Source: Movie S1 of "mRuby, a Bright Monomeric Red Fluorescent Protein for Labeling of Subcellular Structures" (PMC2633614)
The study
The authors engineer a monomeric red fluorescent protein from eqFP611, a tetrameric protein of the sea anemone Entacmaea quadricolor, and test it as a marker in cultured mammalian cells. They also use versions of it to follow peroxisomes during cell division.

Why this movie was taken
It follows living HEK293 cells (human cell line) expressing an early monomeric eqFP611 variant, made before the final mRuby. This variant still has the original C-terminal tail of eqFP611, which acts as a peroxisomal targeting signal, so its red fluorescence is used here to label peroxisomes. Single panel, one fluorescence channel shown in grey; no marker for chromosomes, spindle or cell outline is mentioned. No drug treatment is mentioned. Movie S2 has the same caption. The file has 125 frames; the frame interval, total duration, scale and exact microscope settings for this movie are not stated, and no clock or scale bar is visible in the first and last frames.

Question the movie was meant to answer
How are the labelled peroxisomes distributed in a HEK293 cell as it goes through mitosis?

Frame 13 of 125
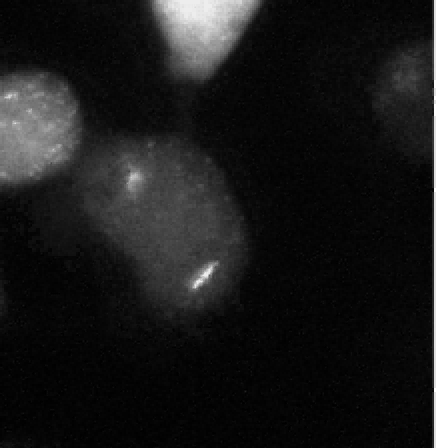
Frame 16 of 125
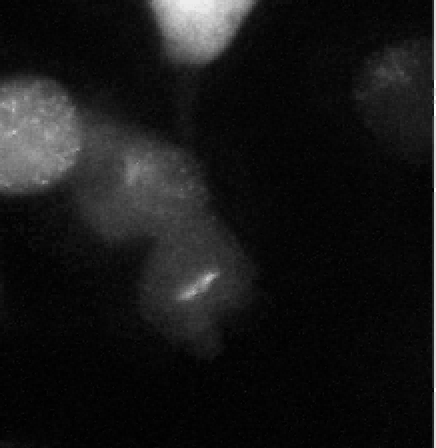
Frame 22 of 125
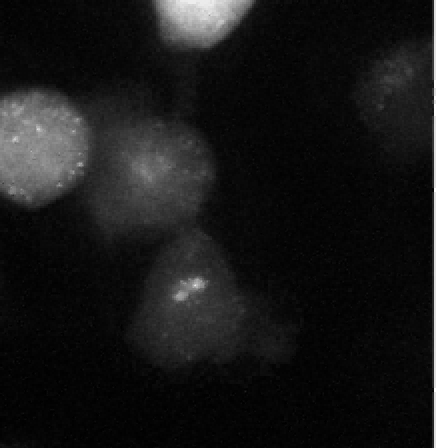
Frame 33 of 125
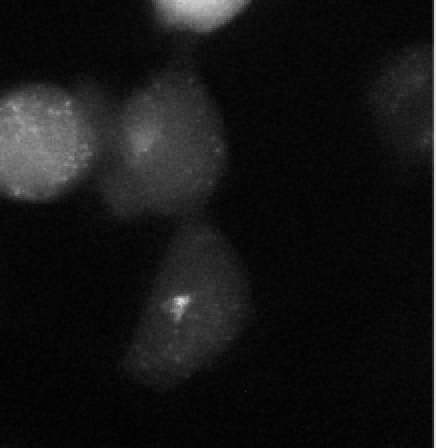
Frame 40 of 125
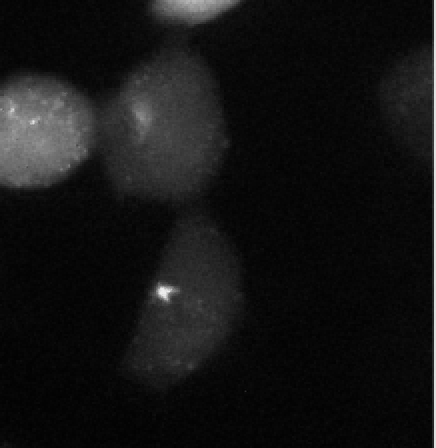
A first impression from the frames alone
A compact cluster becomes a bar across the division axis, then gathers again. Seen: the compact cluster at frame 9 narrows into an oblique bar at frames 11-13. The bar is longest around frames 16-18, breaks into clumps by frame 22 and is compact again by frames 39-40. A cluster fixed only to a point-like pole would not need to flatten across the axis. Inference: peroxisomes may spread over the poleward face of the separating chromosomes or along flattened astral or ER sheets, then be regathered at a centrosome. Notes and S2 already describe the bar, but its cause is unexplained. The lengthening and shortening is the strongest sign of a staged, reversible rearrangement.

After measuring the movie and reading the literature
One peroxisome cluster stretches, then rebundles
In one daughter of one dividing human cell, the clump of peroxisomes spread sideways into a thin bar about twice its former length and then gathered back into a clump; a similar bar, without a clear return, formed at one of two clumps in a second cell.

The tests that would identify a cause, namely 3D imaging with DNA, centriole, microtubule and ER labels and acute dynein inhibition, cannot be run on these files. What follows is about shape only, and 'pole' is inferred from the paper's labelled images.

In the S1 cell the peroxisomes begin in two groups. The lower one is about 21x19 px at frame 5. As the groups move from about 75 to 131 px apart it narrows and lengthens to 33x10 at frame 13 and about 48x12 at frames 17-18, then shortens to 16x15 by frame 40. During frames 12-21 it lies 77-88 degrees from the line joining the groups. Three thresholds agree. So the first reader's description is correct for this group.

It is not general. A thin bar appears at 2 of 4 groups in two dividing cells, and a full return at 1 of 4. The S1 upper group spreads but becomes less elongated (aspect about 2.0 to 1.2-1.5) and fades, so focus may explain it. In S2, one group lengthens from 8x6 to 18x6 px as its partner moves away, unevenly and from a slightly elongated start; the other changes little, and neither clearly re-compacts. Another S2 cell has a flat group with no separation seen. Flattening is therefore not restricted to anaphase.

A rigid disc, smear and saturation are rejected. A rod tipping out of the plane is not: the group rotates and its peak brightens while it shortens. Light above background falls 10-20% during the bar stage and further by frame 40, while a neighbour does not dim, so strict conservation is not shown. Still, gradual thinning, changing lumps and a second example favour real rearrangement, about 80%.

By frames 19-21 the bar has bright ends and a dimmer middle, fitting an edge-on ring or plate or two attachment sites. The reader's chromatin-face and ER-sheet ideas are untested; I saw no chromatin shadow, but that check lacked a control. I lean, without proof, to peroxisomes tethered to a broad or broadening pole. The paper supports broadness: a crescent at 1 of 2 HEK293 metaphase poles (Fig 4C) and a bar-like cap at 1 of 2 HeLa late-anaphase poles (Fig 5), though none at NIH3T3. Worm centrosomes deform under pulling at mitotic exit.

The paper shows such shapes but does not describe their timing in passages read. What is left as new is a measured time course in very few clusters: modest interest.

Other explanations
1. Rigid disc turning edge-on: about 3%. A disc 48 px across always projects at least 48 px in one direction; compact stages are 13-24 px long. Rejected for a rigid disc.
2. Rigid rod tipping from end-on into the image plane and back: about 10%. Not excluded without 3D. For: the peak rises again at frames 36-41, and the cluster rotates during shortening. Against: gradual lengthening, changing lumps and irregular compact shape, and a bar in a second cell.
3. Motion smear: under 2%.
4. Focus change: about 5% for the S1 lower bar, which thins rather than blurs; for the S1 upper cluster focus may explain much or all of the broadening.
5. Saturation or scaling: under 2%. Clipping enlarges the compact stages, which works against the effect.
6. Overexpression or aggregation of this early variant: not excluded in the movies; mRuby-PTS gives crescent or bar shapes at some poles in fixed or single images.

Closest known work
Nearest: PMC2633614 (opened), the source. Same: peroxisomes cluster at spindle poles, and static bar or crescent shapes are visible in Figs 4C and 5. Left as new: the measured time course of lengthening (2 of 4 clusters) and return (1 of 4).
PMC6664238 (opened, review): peroxisomes at poles, then repositioned round reforming nuclei in telophase; cites Asare 2017 on PEX11b. No bar in passages read.
PMC7147112 (opened): C. elegans centrosomes deformed and fractured by microtubule forces at mitotic exit; PCM not peroxisomes, and no re-gathering.
PMC6684319 (opened): PCM ruptures into packets under cortical pulling; two centrioles become apparent. Same difference.
PMC5829501 (opened, partial passages): PP2A and pulling forces disassemble C. elegans PCM.
PMC13337110 (opened): pericentrosomal tubular ER falls after anaphase onset; RTN4 loss unbalances peroxisome partition in HeLa. No bar in passages read.
PMC9263219 (opened, review): Golgi matrix clusters round spindle poles; no bar in passages read.
PMC13643532 (search abstract only): centrosome flattening in anaphase in C. elegans.

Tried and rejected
Tested and rejected: rigid disc, motion smear, saturation and threshold effects. Tested without a useful answer: chromatin shadow beside the bar, none seen and no positive control. Claims narrowed: a general anaphase event (only 2 of 4 clusters, and one flat cluster before separation); reversibility as a repeat finding (1 of 4); bleaching as the cause of light loss (neighbour does not dim). Not run: shape measurement of the S1 upper cluster after frame 31. The automated frame-21 fit in a check split the bar and was replaced by that in a check.

